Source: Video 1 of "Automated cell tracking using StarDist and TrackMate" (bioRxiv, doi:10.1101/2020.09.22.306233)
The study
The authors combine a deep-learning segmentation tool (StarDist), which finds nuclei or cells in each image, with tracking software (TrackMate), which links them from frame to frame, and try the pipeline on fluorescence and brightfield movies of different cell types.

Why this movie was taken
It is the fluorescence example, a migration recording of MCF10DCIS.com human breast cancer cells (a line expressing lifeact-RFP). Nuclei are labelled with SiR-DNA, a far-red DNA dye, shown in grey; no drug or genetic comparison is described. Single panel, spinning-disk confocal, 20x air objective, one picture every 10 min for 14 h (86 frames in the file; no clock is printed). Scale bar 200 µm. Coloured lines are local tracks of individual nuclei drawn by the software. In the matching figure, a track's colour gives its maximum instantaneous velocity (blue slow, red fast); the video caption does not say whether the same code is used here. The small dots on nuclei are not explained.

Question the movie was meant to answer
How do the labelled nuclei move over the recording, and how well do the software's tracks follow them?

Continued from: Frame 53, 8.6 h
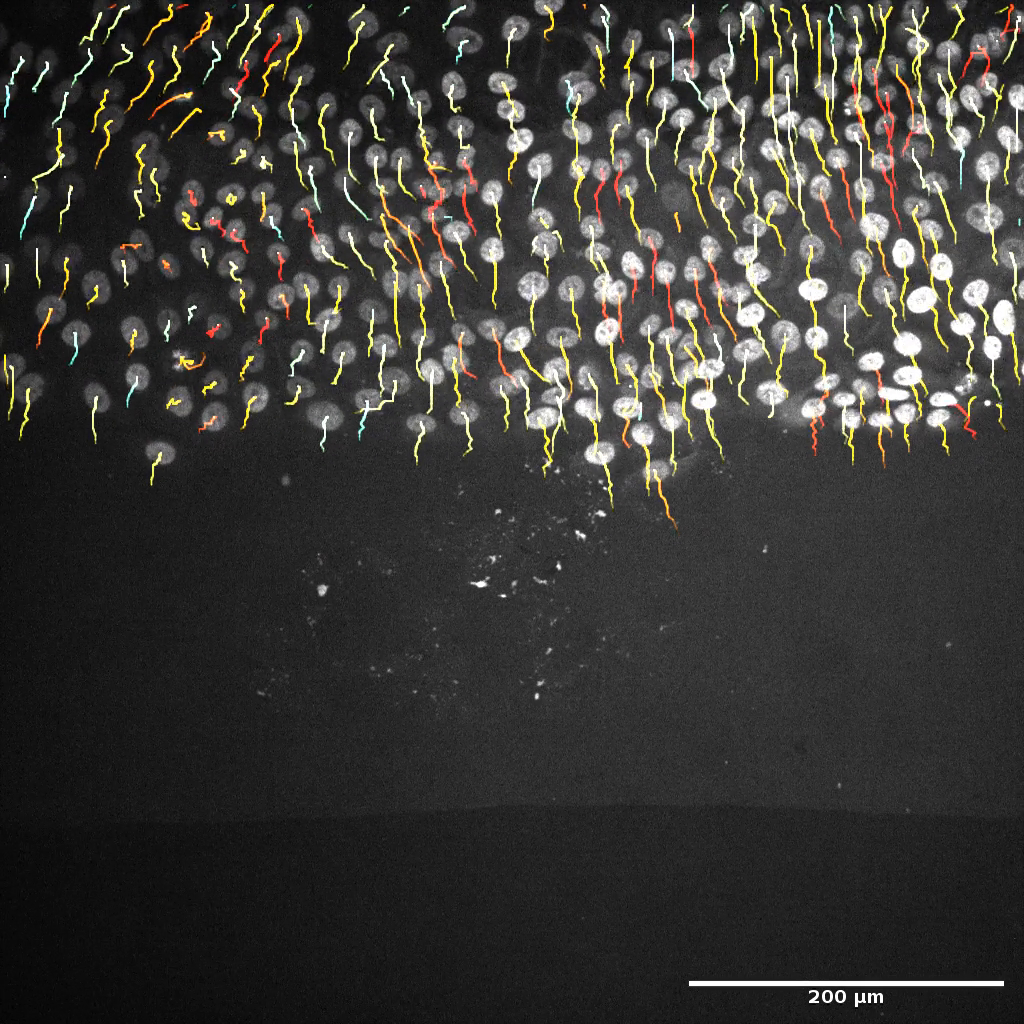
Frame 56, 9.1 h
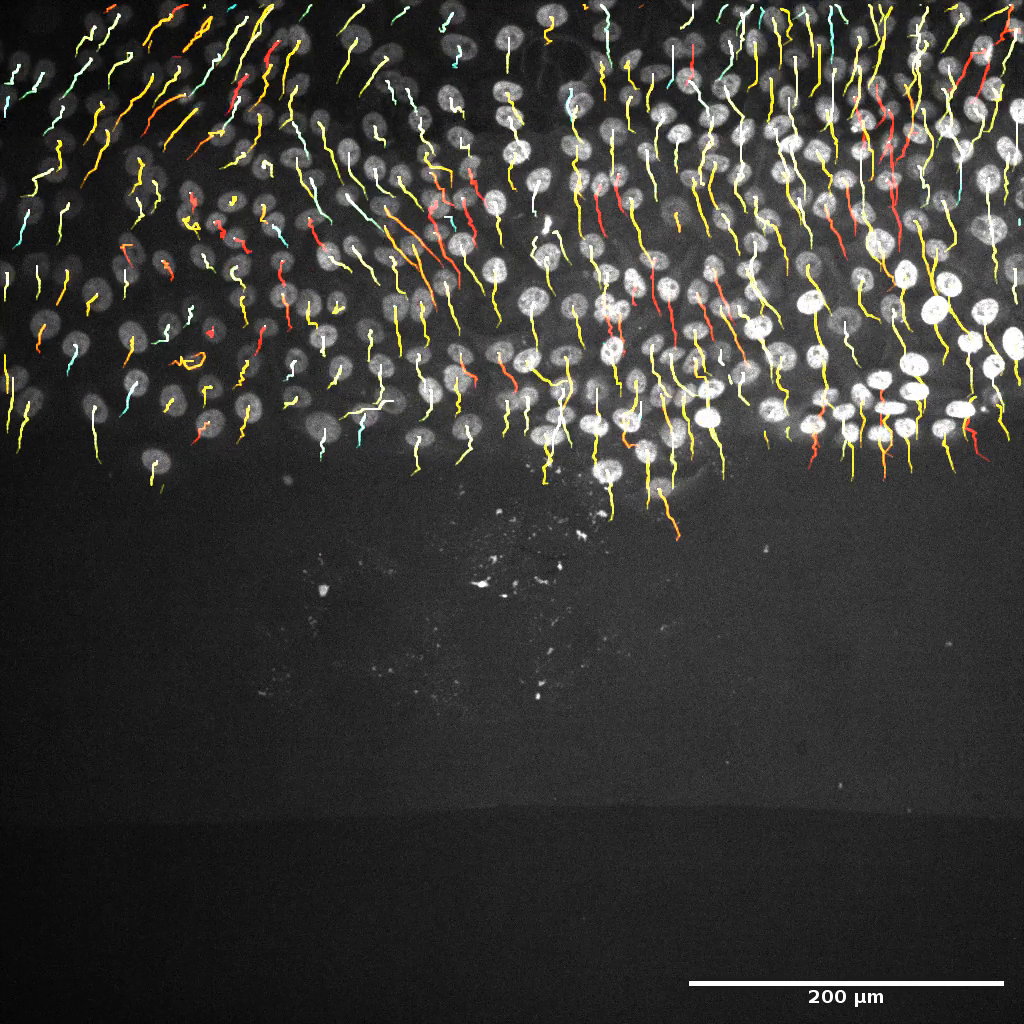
The sheet keeps advancing, fastest around the protruding region and in the rows behind the cluster. The three foremost nuclei there gained about 10-12 µm in 30 min (20-24 µm per hour), as did some neighbours and the bay nucleus. The second leader moved at least as far as the foremost one, so the region probably advances as a broad, mechanically linked group. The cluster front gained roughly 8-10 µm, less than the 11 µm typical of rows behind it, so followers may be pressing forward. Front nuclei farther away gained only 5-8 µm, including a far-side leader that has kept a lead of about 30 µm over its neighbours.

At mid-depth, a previously ordinary nucleus entered mitosis: it became clumped by 8.7 h and a compact bar by 8.9 h, as chromosomes gather on a metaphase plate. Two tracks start on either side of the bar and diverge, forecasting two daughters.

In the cluster, one flattened nucleus stays thin while the second has become slightly fuller, again favouring reversible compression.

The bay nucleus's own track has ended although it is still plainly visible; short segments just ahead may be fragments of its later path.

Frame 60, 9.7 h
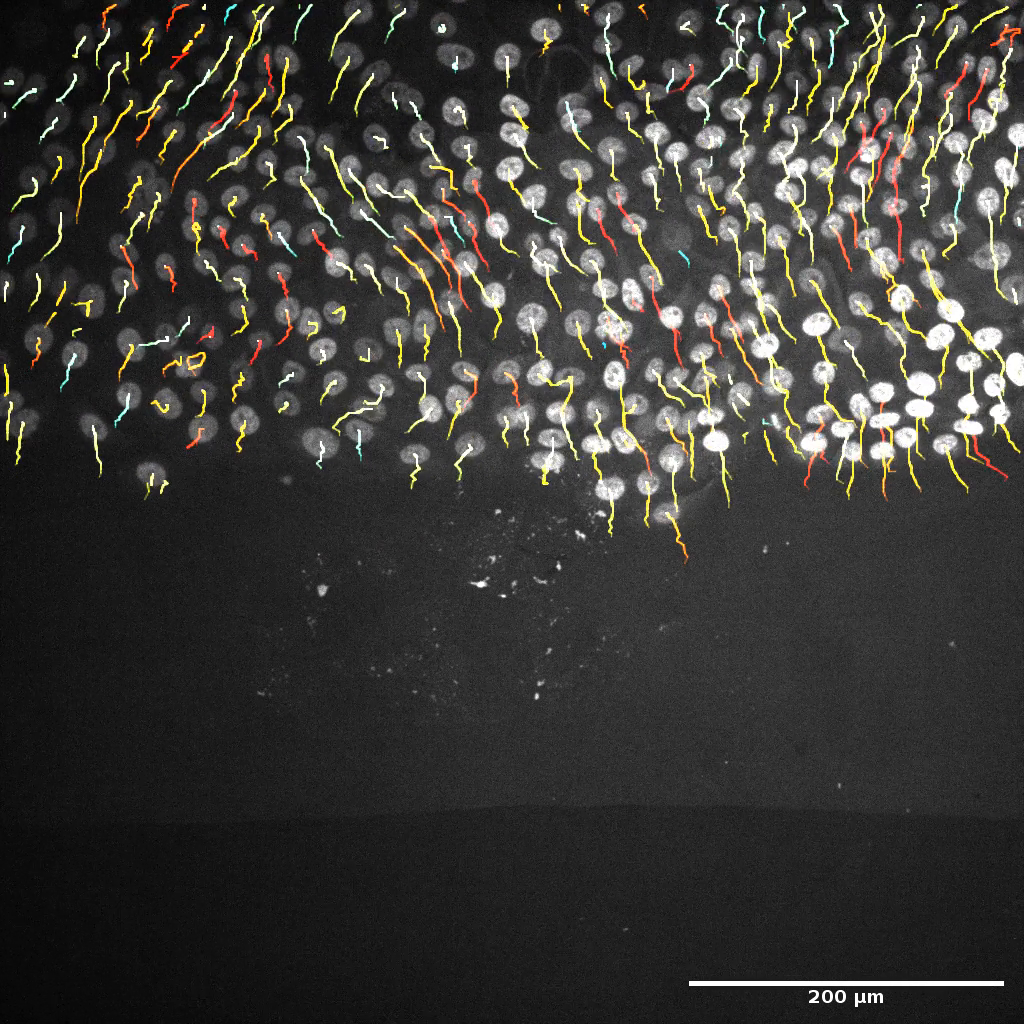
The sheet advances at its established pace while cells in it divide. At mid-depth, the metaphase bar split at 9.2 h into two parallel bodies, which rounded into two small nuclei about 13 µm apart, each on the track drawn for it: a completed division followed by the software. In the bay, chromatin that was still one rounded nucleus at 9.1 h became spiky clumps by 9.4 h and a tilted, partly blurred bar by 9.7 h, which fits metaphase in a cell rounding out of focus. Its track broke off at this point, and the short segments ahead probably belong to future daughters.

The protruding group stretches unevenly: the foremost and third leaders gained about 16-20 µm (24-30 µm per hour), the second about 11 µm, like most of the front, including the cluster (10-12 µm). The third is probably catching up through the group's shared traction. Flattened cluster nuclei remain thin without separating, again favouring compression.

Behind the protruding region, a nucleus faded to a blurred disc while travelling with the sheet, probably leaving the focal plane; its track ended, though a faint nucleus remains.

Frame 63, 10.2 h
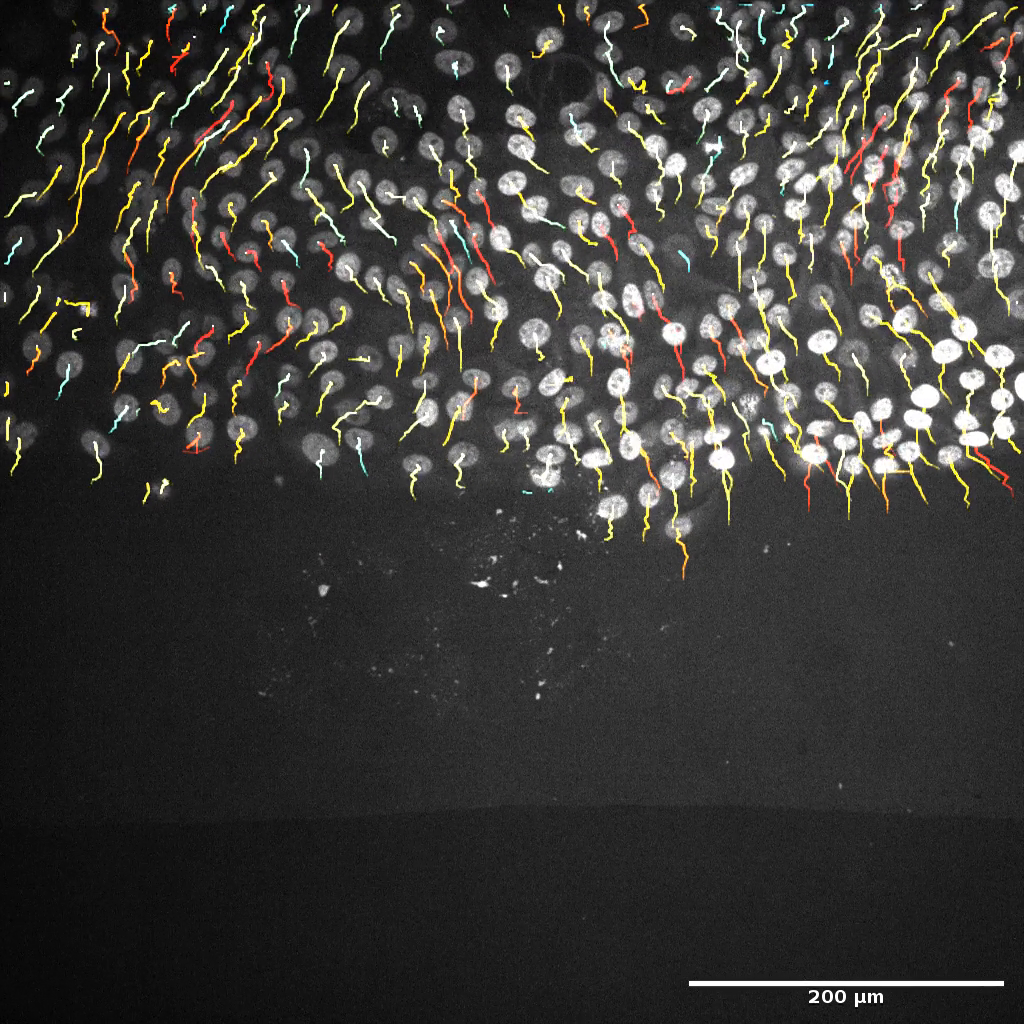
Several cells enter or complete mitosis while the sheet keeps advancing, so proliferation and migration run side by side. At mid-depth, one nucleus became clumped by 9.9 h, formed a speckled ring at 10.0 h and a compact bar by 10.2 h, which fits chromosomes aligning on a metaphase plate. Behind the bay, another nucleus has just broken into spiky clumps, probably prophase or prometaphase. On the far side, the clumped nucleus seen at 8.6 h has given way to two nuclei on two tracks, so it divided. The far side's foremost cell, which led its neighbours by about 30 µm, condensed to a compact bright spot between 10.0 and 10.2 h. Two short tracks already flanked that place, so they may forecast its daughters, though death is possible.

In the bay, the bar has been replaced by two small bodies about 11 µm apart on either side of its place, each growing along its own short track, as expected of daughters.

In the main protrusion, the foremost leader gained about 8-10 µm forward while also slipping sideways, the second about 11-12 µm, the third 7-8 µm and the cluster 6-9 µm, so the protrusion barely lengthens. A sharp sideways jog on a front cluster track matches no nuclear movement so far, and is probably an upcoming linking error.

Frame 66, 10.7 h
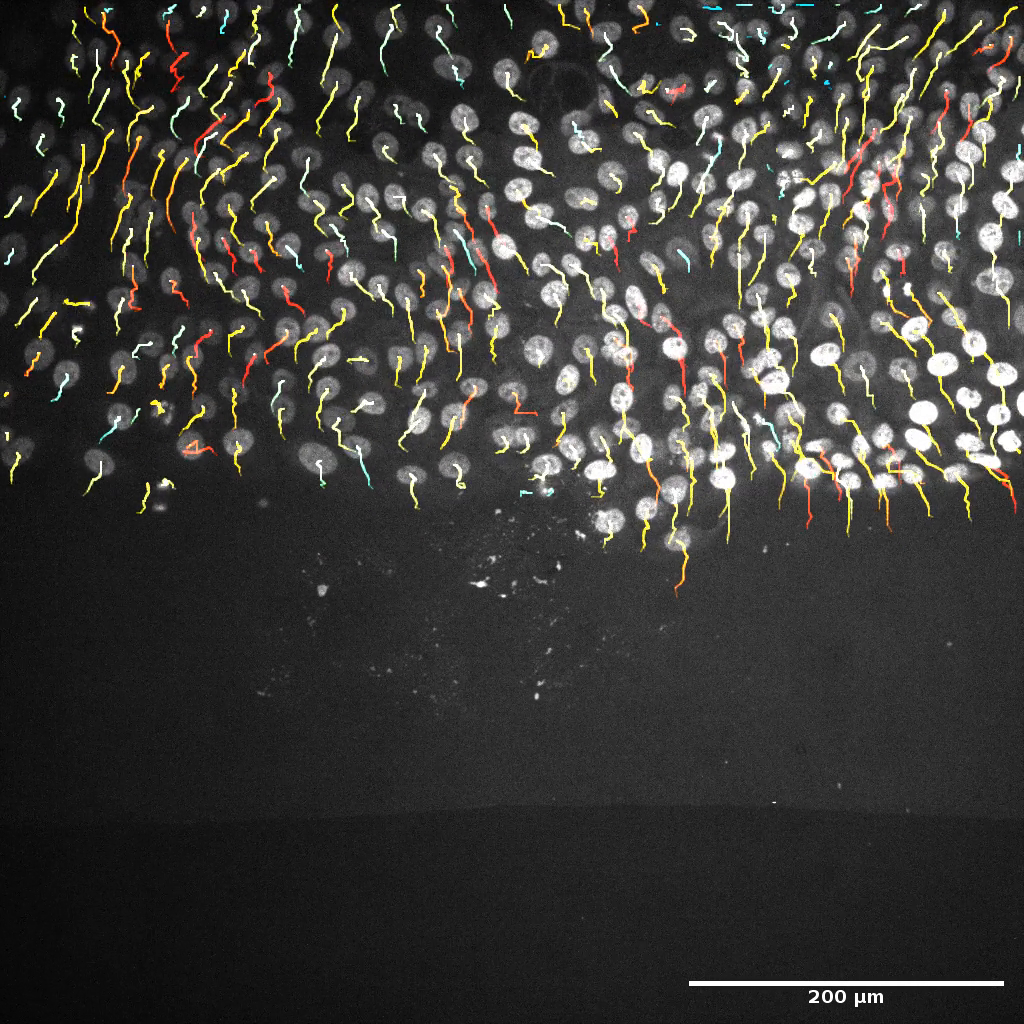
Cells complete division inside the moving sheet without visibly interrupting its overall advance. Behind the strongly stained cluster, a nucleus already clumped at 10.2 h condensed by 10.4 h, and two small bright bodies lay about 12 µm apart by 10.7 h. That fits spindle-driven separation of sister chromatids. Each body sits on its own branch of a fork already drawn at 10.2 h, so the tracks followed both daughters. The earlier mid-depth bar has likewise given way to two bodies about 13 µm apart, and on the far side another bar, present from 10.2 h, has split.

At the far front, the compact spot has become two parallel bodies about 14 µm apart, one dimmer, as in anaphase. This cell led that side, but it has gained nothing while dividing and its neighbours are closing in; in mitosis a cell probably rounds up and loses traction. Just behind it, another nucleus has broken into clumps. Behind the bay, the spiky nucleus compacted into a small, irregular bar but has not split, so it is probably near metaphase.

The three leaders of the main protrusion gained about 8-9 µm, like the cluster, so the protrusion has stopped lengthening for now, probably a pause in its extra traction.

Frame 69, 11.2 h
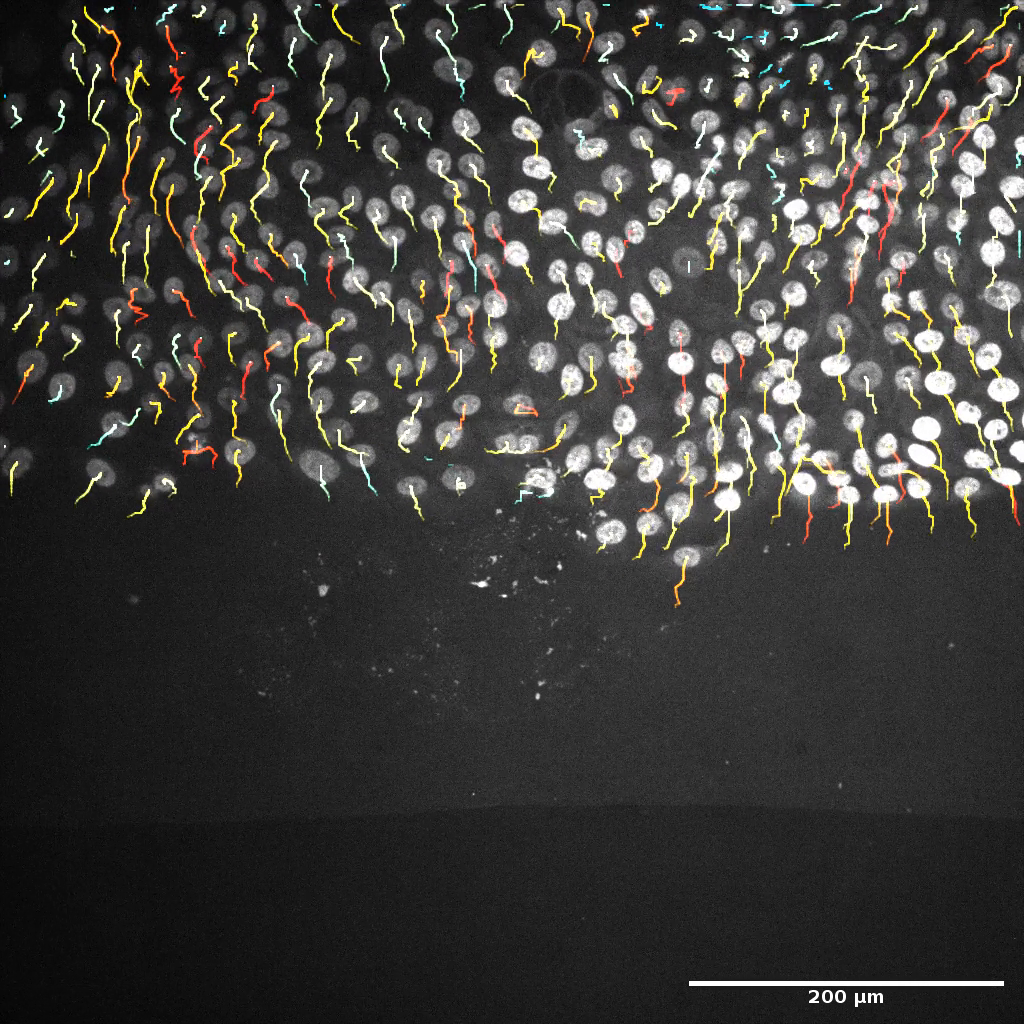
The sheet keeps advancing, with its foremost leader only slightly ahead of the rest in pace. That leader gained about 10-11 µm forward (20-22 µm per hour) while sliding several micrometres sideways, against 8-10 µm for its near follower and the strongly stained front cluster, and 6-7 µm for ordinary front cells farther away. Its nucleus also became an oval lying across the direction of travel, probably reshaped as the cell spreads and neighbours hold it from behind.

Behind the cluster, the two sister chromatin bodies moved farther apart and grew fuller while travelling with the sheet, as expected of daughter nuclei re-forming. Behind the bay, the bar has filled into a small nucleus, and a second small nucleus lies about 13 µm away; they are probably its daughters. At the far front, the brighter sister is now a full nucleus and its dim partner is returning to focus on the neighbouring track, which supports division. Beside them, another front nucleus has just broken into clumps.

Long sideways links now span neighbouring nuclei in the front cluster and beside the bright debris, although no nucleus made such a crossing; they are probably linking errors.

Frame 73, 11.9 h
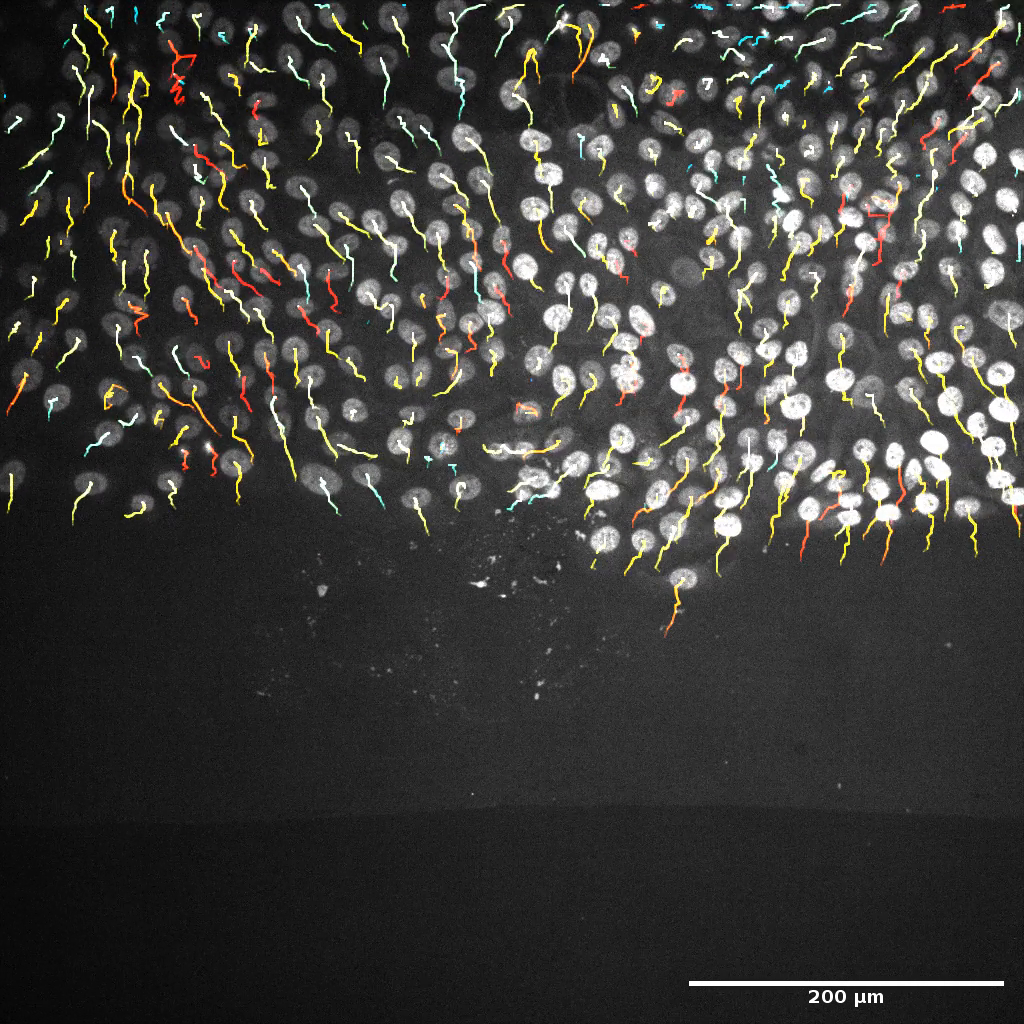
The sheet speeds up along the strongly stained cluster, so its farthest leader no longer outpaces that region. The leader gained about 14 µm in 40 min (roughly 21 µm per hour) and cluster front nuclei 11-16 µm, whereas the followers directly behind the leader gained 11-12 µm, so the gap behind it is slowly opening. Shared tension or pressure from crowded rows may be evening out speeds across the rest of the front. Front cells on the far side gained only about 7-10 µm, and the far-side leader, having divided, has lost its whole lead: its two daughter nuclei now lie level with their neighbours, each on its own track.

Cells beside the bright debris are holding back: the adjacent outer leader and nearby nuclei moved only about 4-7 µm, and the debris stayed put. It may obstruct them or offer poor adhesion. The long sideways link there still spans nearly stationary nuclei, strengthening my view that it is an error.

Behind the cluster, the probable daughters advance with fuller nuclei and stable spacing of about 18 µm, each on its own track, as expected after division. At the far front, the clumped nucleus formed a bar by 11.4 h and has just split into two bodies about 16 µm apart, one on each of two neighbouring tracks.

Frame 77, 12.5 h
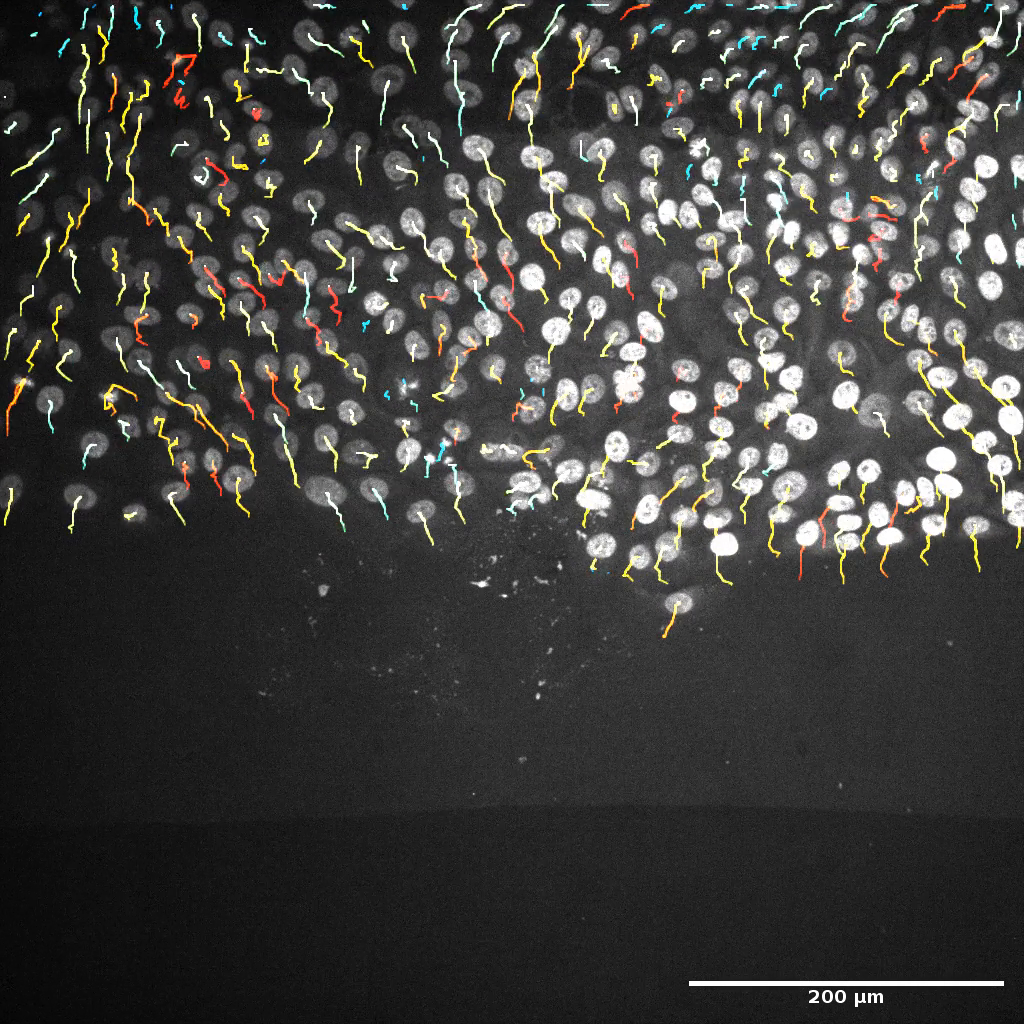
The sheet keeps migrating as a connected front while cells behind it enter mitosis. In 40 min the farthest leader gained about 15 µm (22 µm per hour). The front of the strongly stained cluster matched it with 12-16 µm, but the followers behind the leader made only 10-13 µm, so the leader's lead over them is growing again. It probably pulls harder, though its moderate gain suggests junctions still restrain it. Front cells on the far side made about 8-11 µm. The outer leader beside the debris managed only about 5 µm, which supports local obstruction or poor adhesion.

Well behind the cluster, a rounded nucleus turned speckled by 12.4 h and spiky by 12.5 h, as in prophase to prometaphase. Another nearby became dim fragments amid short tracks; mitosis or death is possible. At the far front, the two bodies have filled out into two separate nuclei, each on its own track, so that division is complete.

The long link beside the debris now appears as shorter segments over almost stationary nuclei, consistent with a linking error.

